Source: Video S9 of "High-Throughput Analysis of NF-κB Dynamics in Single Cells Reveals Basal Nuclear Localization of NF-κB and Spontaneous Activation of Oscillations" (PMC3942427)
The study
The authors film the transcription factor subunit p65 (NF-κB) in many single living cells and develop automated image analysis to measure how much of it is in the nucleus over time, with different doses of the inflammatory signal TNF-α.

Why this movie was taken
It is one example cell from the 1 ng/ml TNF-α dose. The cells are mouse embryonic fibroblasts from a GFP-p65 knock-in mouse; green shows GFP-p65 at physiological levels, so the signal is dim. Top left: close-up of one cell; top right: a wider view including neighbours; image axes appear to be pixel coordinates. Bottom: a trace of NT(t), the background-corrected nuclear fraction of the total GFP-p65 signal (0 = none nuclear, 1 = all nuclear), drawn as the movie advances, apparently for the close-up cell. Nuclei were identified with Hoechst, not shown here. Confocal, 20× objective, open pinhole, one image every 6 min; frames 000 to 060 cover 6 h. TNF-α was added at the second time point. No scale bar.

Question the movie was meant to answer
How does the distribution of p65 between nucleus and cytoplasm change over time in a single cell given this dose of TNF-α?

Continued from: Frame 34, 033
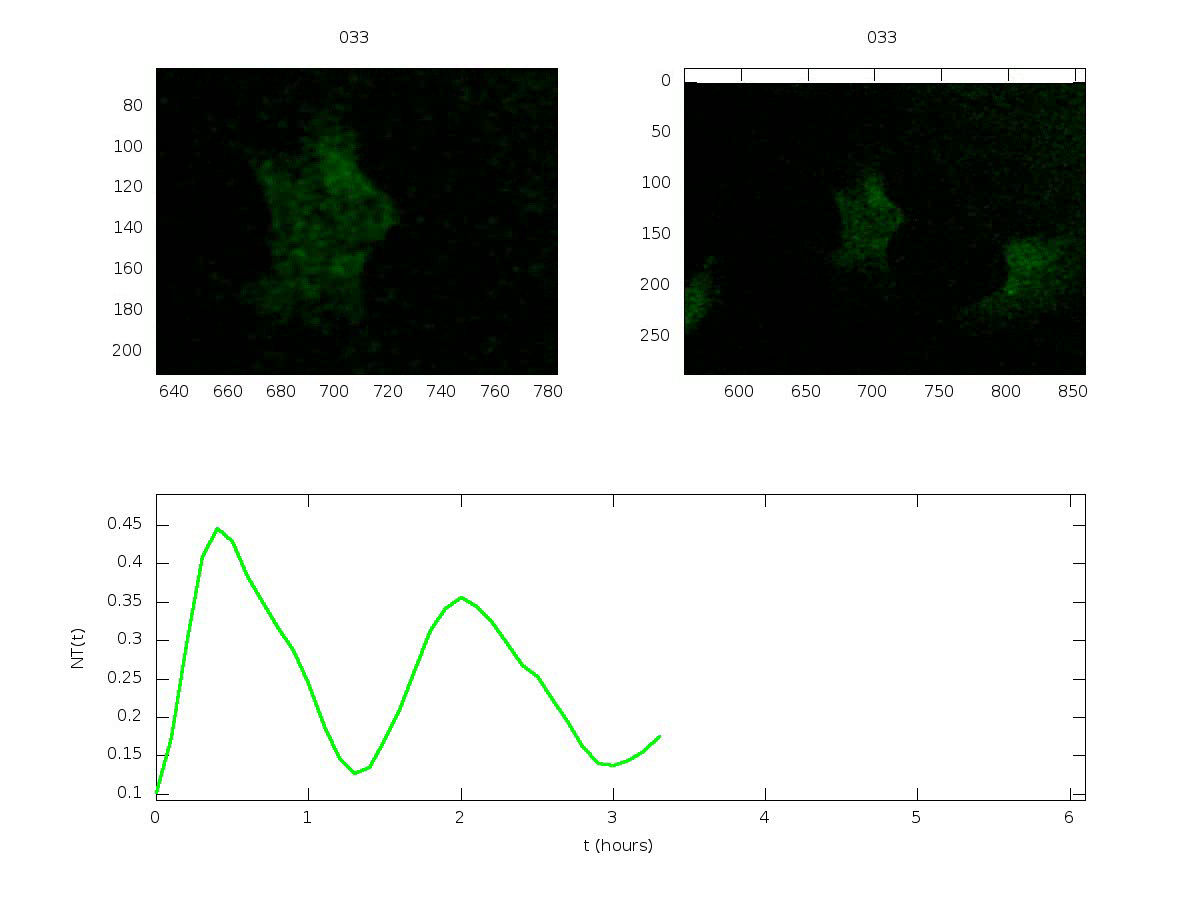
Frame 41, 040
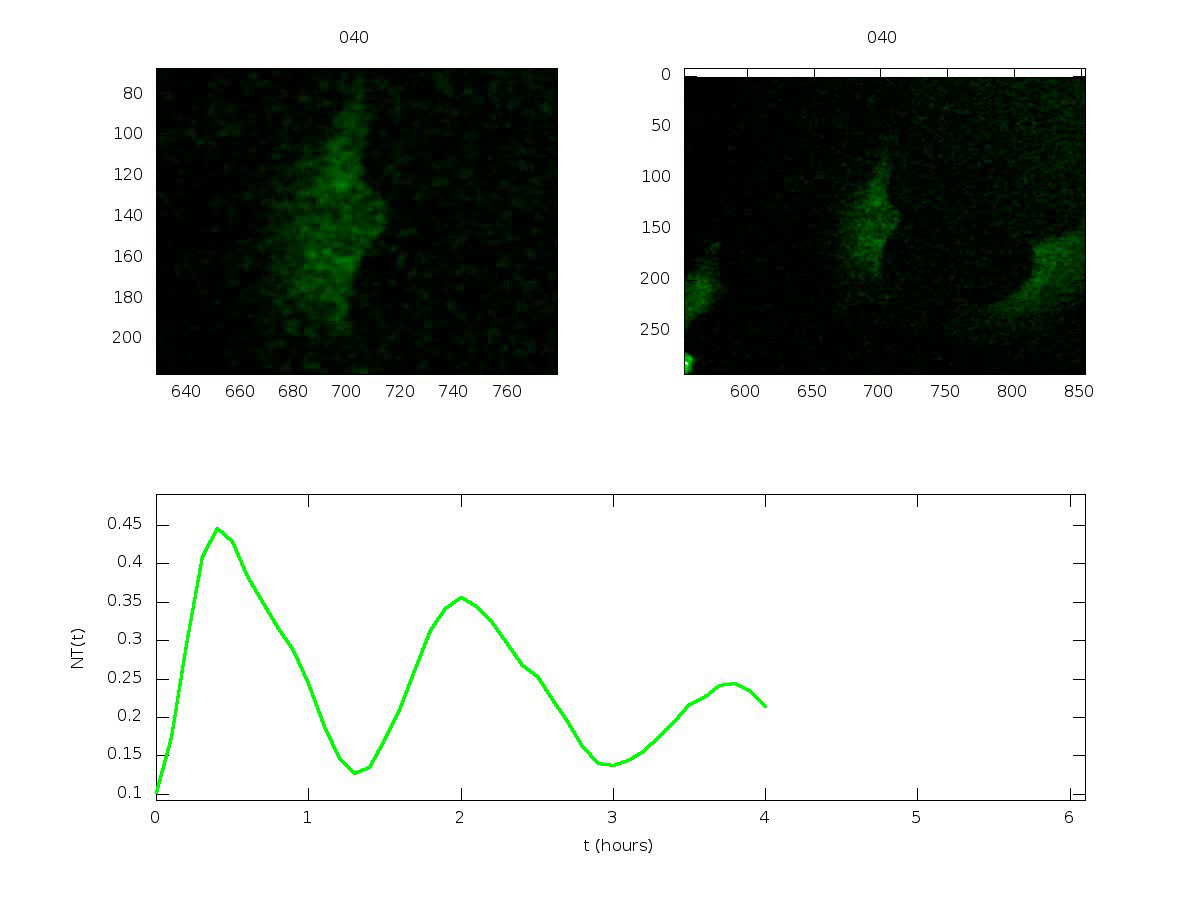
This fibroblast has completed a third, still smaller entry of p65 and is turning to export again, about 234 minutes after TNF-α. NT rose in uneven, then shrinking steps to about 0.245 at 222 minutes, then fell to 0.235 and 0.215. The image agrees: the nucleus, at the base of the bulge in the cell edge, became about a third brighter than the cytoplasm around it at 222 minutes and is now about a fifth dimmer.

Each rise from its trough has been smaller, about 0.35, 0.23 and now 0.11, while the troughs barely differ. The peaks are 108 minutes apart, against 96 before, a difference of only two images. Population averages can appear damped because cells drift out of step, but here one cell damps. IKK may reactivate more weakly each cycle, through A20 or falling TNF-α. Neither loss of TNF-α nor drift between cells is needed, however: GFP-p65 fibroblasts also damp under a continuous flow of TNF-α (PMC4798970), and the slower inhibitor IκBε can damp the cycle in models (PMC3694842).

The cell has narrowed into a spindle, which may slightly alter NT. The neighbour has elongated, and its nucleus remains unreadable.

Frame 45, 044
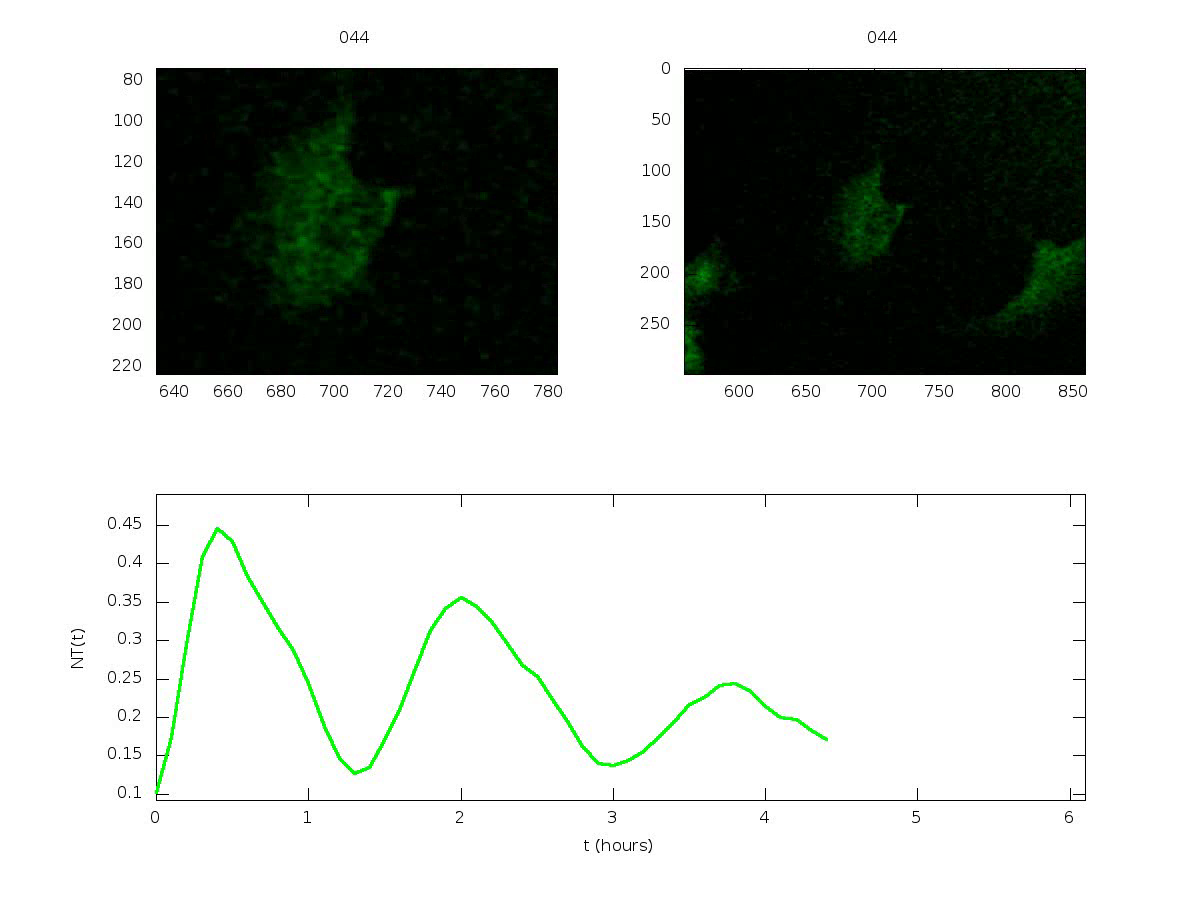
This fibroblast is still exporting p65 from its third entry, about 258 minutes after TNF-α. NT fell from about 0.215 to 0.20, nearly paused for one image, then dropped to about 0.17. The pause is small and the fall resumed at once, so it is probably measurement variation rather than renewed import.

About 70% of the third rise has been reversed 36 minutes after its peak, against nearly 60% in the first two pulses, although so small a pulse makes this proportion uncertain. Export timing is thus broadly preserved while amplitude shrinks, which fits weaker IKK reactivation with IκBα resynthesis still able to recapture p65; neither is shown.

The cell has shortened its long process and broadened, and the bulge has sharpened into a pointed process. At its base the nucleus shows as a faint dim patch, about 0.7 times as bright as the mottled cytoplasm around it, so the image supports clearance, less sharply than in the two earlier troughs. The neighbour's nucleus remains unreadable.

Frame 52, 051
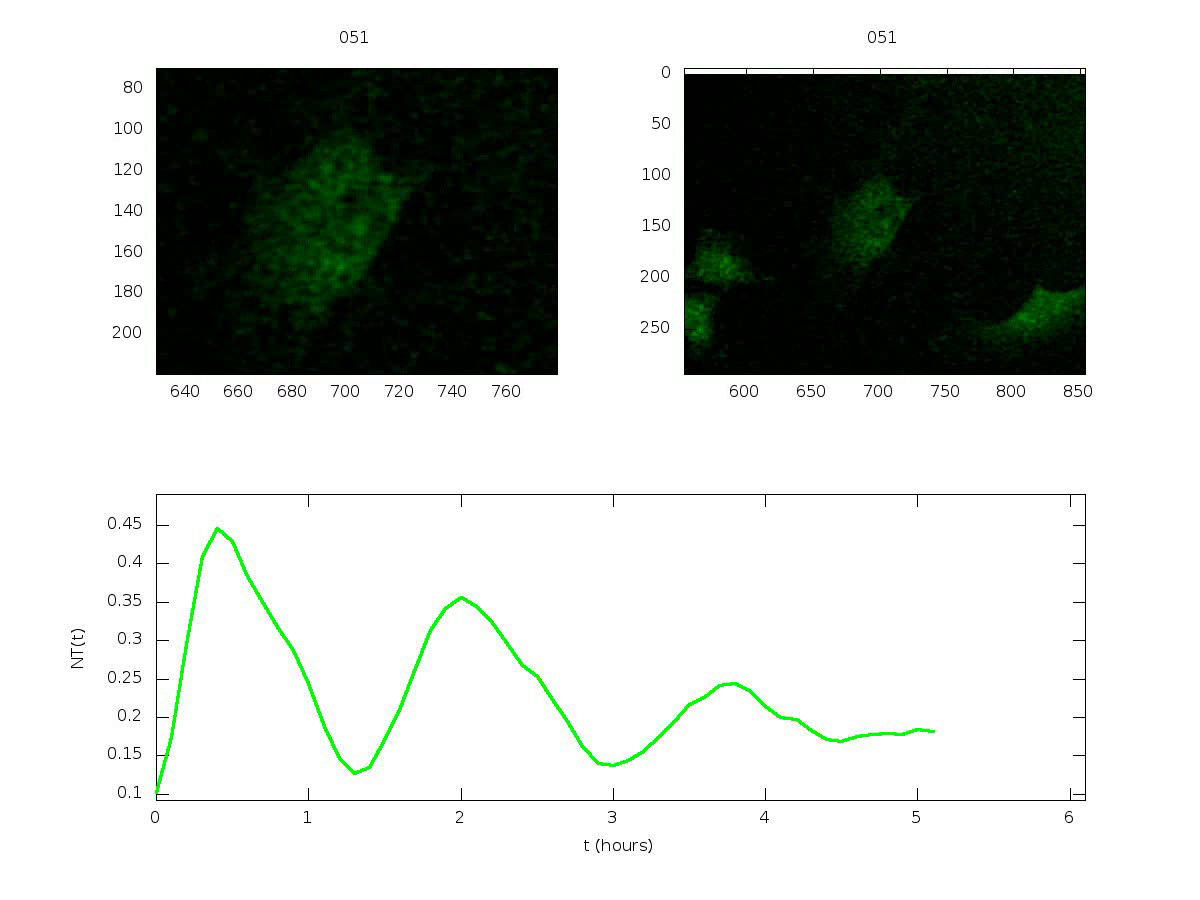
The fibroblast has stopped exporting p65 before fully clearing its nucleus and is settling near balance, about 300 minutes after TNF-α. NT bottomed out near 0.168 at 264 minutes, then crept up to only about 0.18. Six images after the previous two troughs it had gained about 0.2 and 0.09; here it has gained little more than 0.01, so no clear fourth entry has begun.

Only about 70% of the third rise was reversed, and the nucleus stayed brighter, at about 0.7 of its surroundings against 0.5 to 0.6 in the earlier troughs, so recapture of p65 was less complete this time. A smaller pulse may have induced less new IκBα, while weak, persistent IKK activity kept removing some. Import and export would then match, leaving more nuclear p65 than at rest.

The dim nuclear patch has mostly blended in since the trough. The cell has withdrawn its points and become compact, and thicker cytoplasm over the nucleus could raise both NT and the nuclear brightness. The neighbour's nucleus remains unreadable.

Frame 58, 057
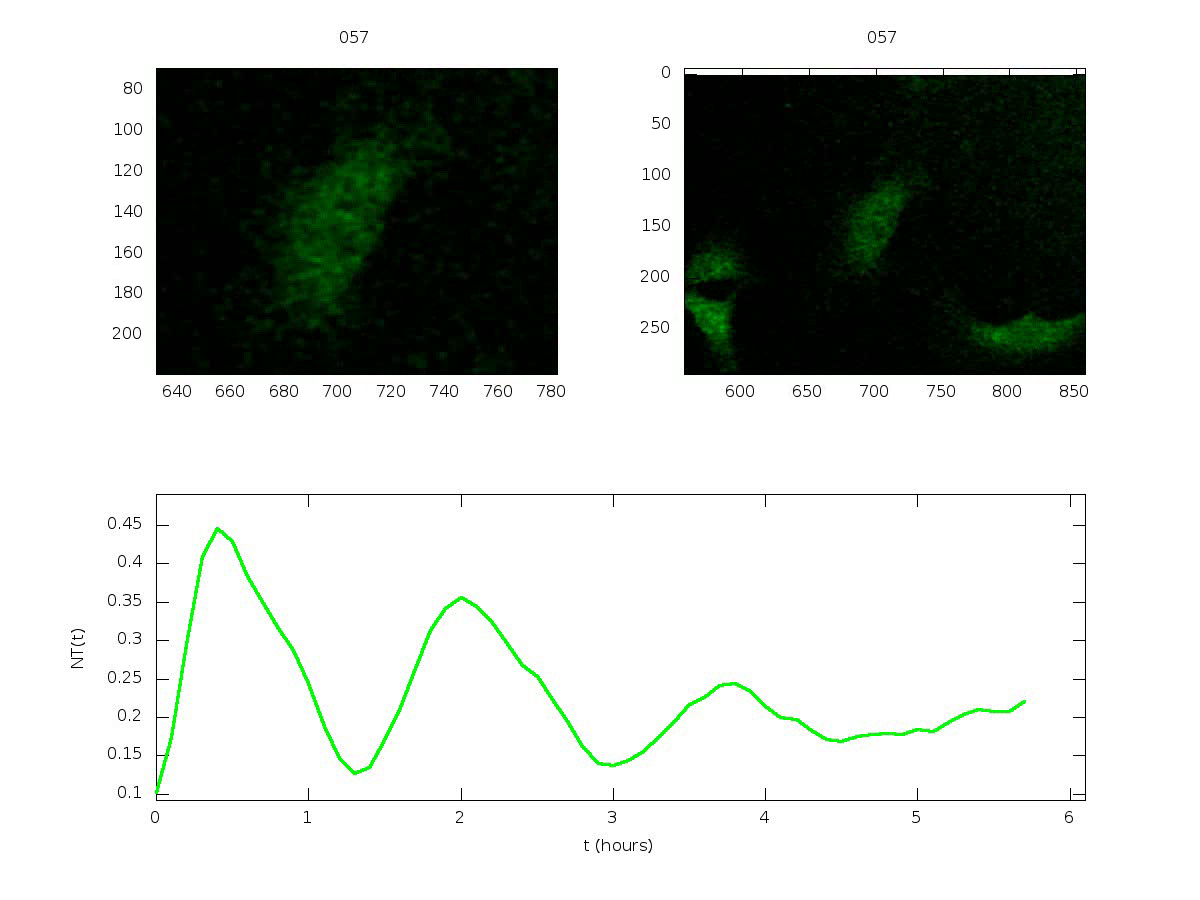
The fibroblast has let its nuclear p65 drift slightly upward, which may be a late, weak fourth entry but is not clearly one. NT rose from about 0.18 to 0.21 in three images, paused near 0.207, then reached 0.22 at 336 minutes after TNF-α. It has gained only about 0.05 in the 72 minutes since its trough, whereas the previous two rises had already peaked after 42 to 48 minutes.

Some IKK activity may be removing IκBα again, with resynthesis nearly keeping pace. Random shifts around a balance are as likely: an unstimulated cell in the same study drifts by about as much over a similar time while its nucleus still excludes p65.

The image does not decide: the nuclear region varies between about 0.8 and 1.0 of its surroundings with no steady climb, and p65 is mottled throughout. The cell has also narrowed into a slanted spindle, so more cytoplasm may lie over the nucleus and inflate NT. The neighbour has stretched out, its nucleus still unreadable.

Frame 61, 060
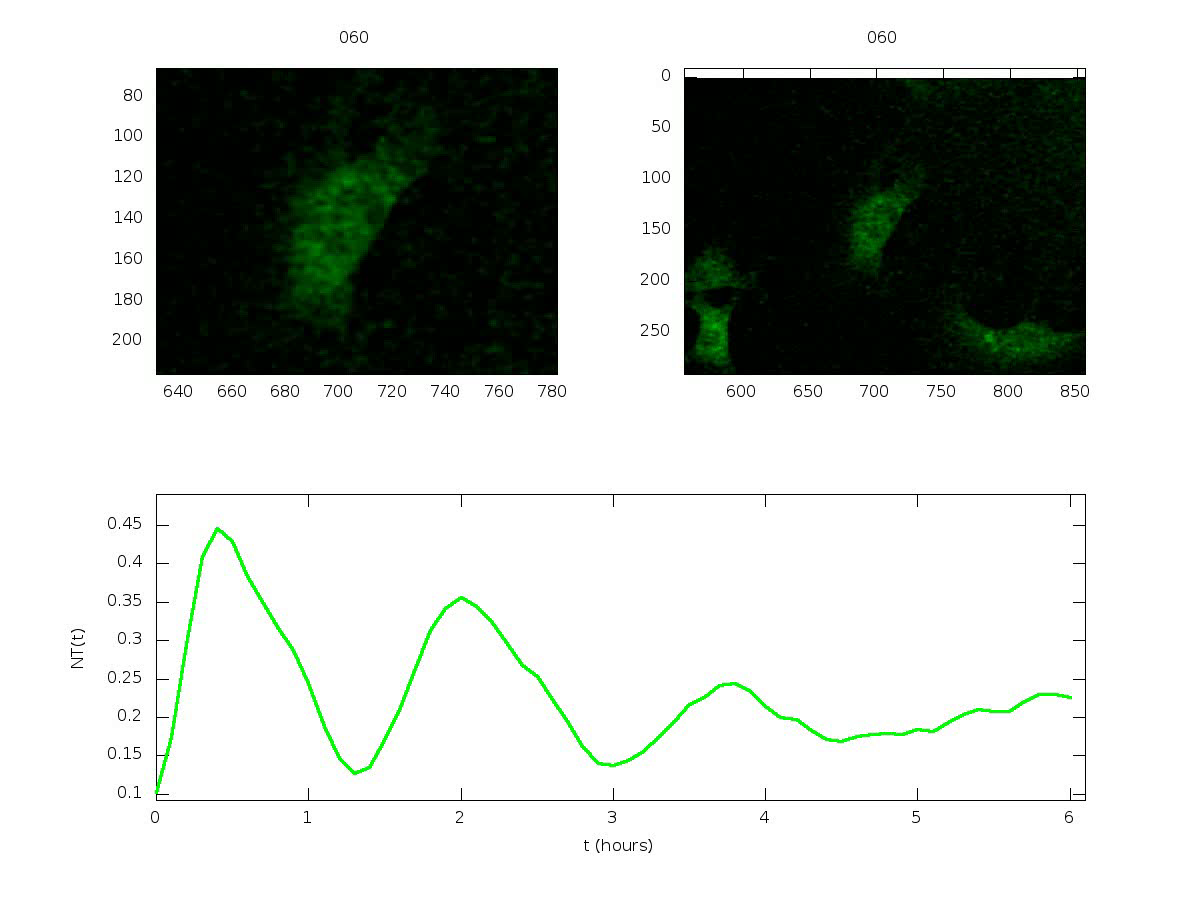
The fibroblast ends the movie, 354 minutes after TNF-α, with p65 held near balance and no fourth pulse established. NT rose from about 0.22 to 0.23, held there for one image, then slipped to about 0.225, a drop too small to establish a reversal. The nuclear region is about as bright as its surroundings, and the faint dim patch beside the concave edge appears clearly only in this last image, so it cannot be taken as clearance.

If this is a peak, the rises measure about 0.35, 0.23, 0.11 and 0.06, and it comes about two hours after the third. That would fit a weak fourth cycle, but the last rise is no larger than the drift of an unstimulated cell in the same study, and cell shape could still affect NT.

At this dose, then, the cell moves p65 in three damped pulses of similar spacing and ends with about twice its starting nuclear fraction. The lasting loss of the dark oval supports some extra nuclear p65, though thicker cytoplasm may add to it. Falling IKK reactivation through A20, slower inhibitors such as IκBε and falling TNF-α could all contribute; the movie cannot separate them. The neighbour's nucleus remains unreadable.

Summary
In these fibroblasts, p65 shuttles between cytoplasm and nucleus, and its location reports the balance of import and export. From other work, TNF-α activates IKK, which destroys IκBα and frees p65 to enter; p65 then induces IκBα, which carries it back out, and A20, which restrains IKK.

At rest, p65 was excluded from the nucleus (NT about 0.1). After TNF-α it entered rapidly, peaking near 0.445 at 18 minutes, then was exported to 0.125 by 72 minutes. A second entry peaked at 0.355 at 114 minutes and was cleared to 0.137 by 174 minutes. A third reached 0.245 at 222 minutes and fell only to 0.168 at 264 minutes. NT then crept up to 0.23 by about 342 minutes, too little to establish a fourth entry. Repeated overshoot and reversal fits delayed negative feedback by IκBα. The movie shows neither IKK nor IκBα.

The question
At 1 ng/ml, p65 in this cell enters and leaves the nucleus in damped pulses, with less than half of it measured as nuclear even at the highest peak. Image and trace agree for the first two cycles: exclusion at 000, a bright nucleus at 003 and 005, evening out by 011, exclusion at 013, re-entry at 017 to 022 and renewed exclusion at 029. The third cycle (033 to 044) is weaker but also visible, with the nucleus about a third brighter than the nearby cytoplasm at its peak and dimmer than it by 044. A fourth (057 to 060) is not established: an unstimulated cell in the same study drifts by as much. The trace seems to be averaged over neighbouring images, so its small rise at 001 is probably not early entry. One cell cannot show how typical this is: another cell shown at the same dose has one main pulse and then stays near 0.2.

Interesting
1. The pulses shrink while the rhythm changes little: rises of about 0.35, 0.23 and 0.11, with peaks 96 and 108 minutes apart, a difference of only two images. In models, the delay in making IκBα sets the period, which is nearly insensitive to input strength (PMC3694842). Damping is fairly certain in this cell; the mechanism is a guess. GFP-p65 fibroblasts also damp under continuous flow at 10 ng/ml (PMC4798970), so TNF-α loss is not required there; A20, the slower inhibitor IκBε or the loop itself could damp it. Continuous flow at 1 ng/ml, with and without A20 or IκBε, would separate these.

2. The third clearance was incomplete and no strong rise followed. A small pulse may induce too little IκBα to recapture p65 fully. Confidence is moderate to low, because a thicker cell could raise NT. Imaging tagged IκBα with p65, in z-stacks with a nuclear marker, would test this.

3. The cell went from spindle to spread, compact and spindle again. TNF-α may promote this remodelling, or it may be ordinary motility. The shape change is certain, its cause unknown. Unstimulated controls and IKK inhibition would help, as would correlating shape with NT across many cells.

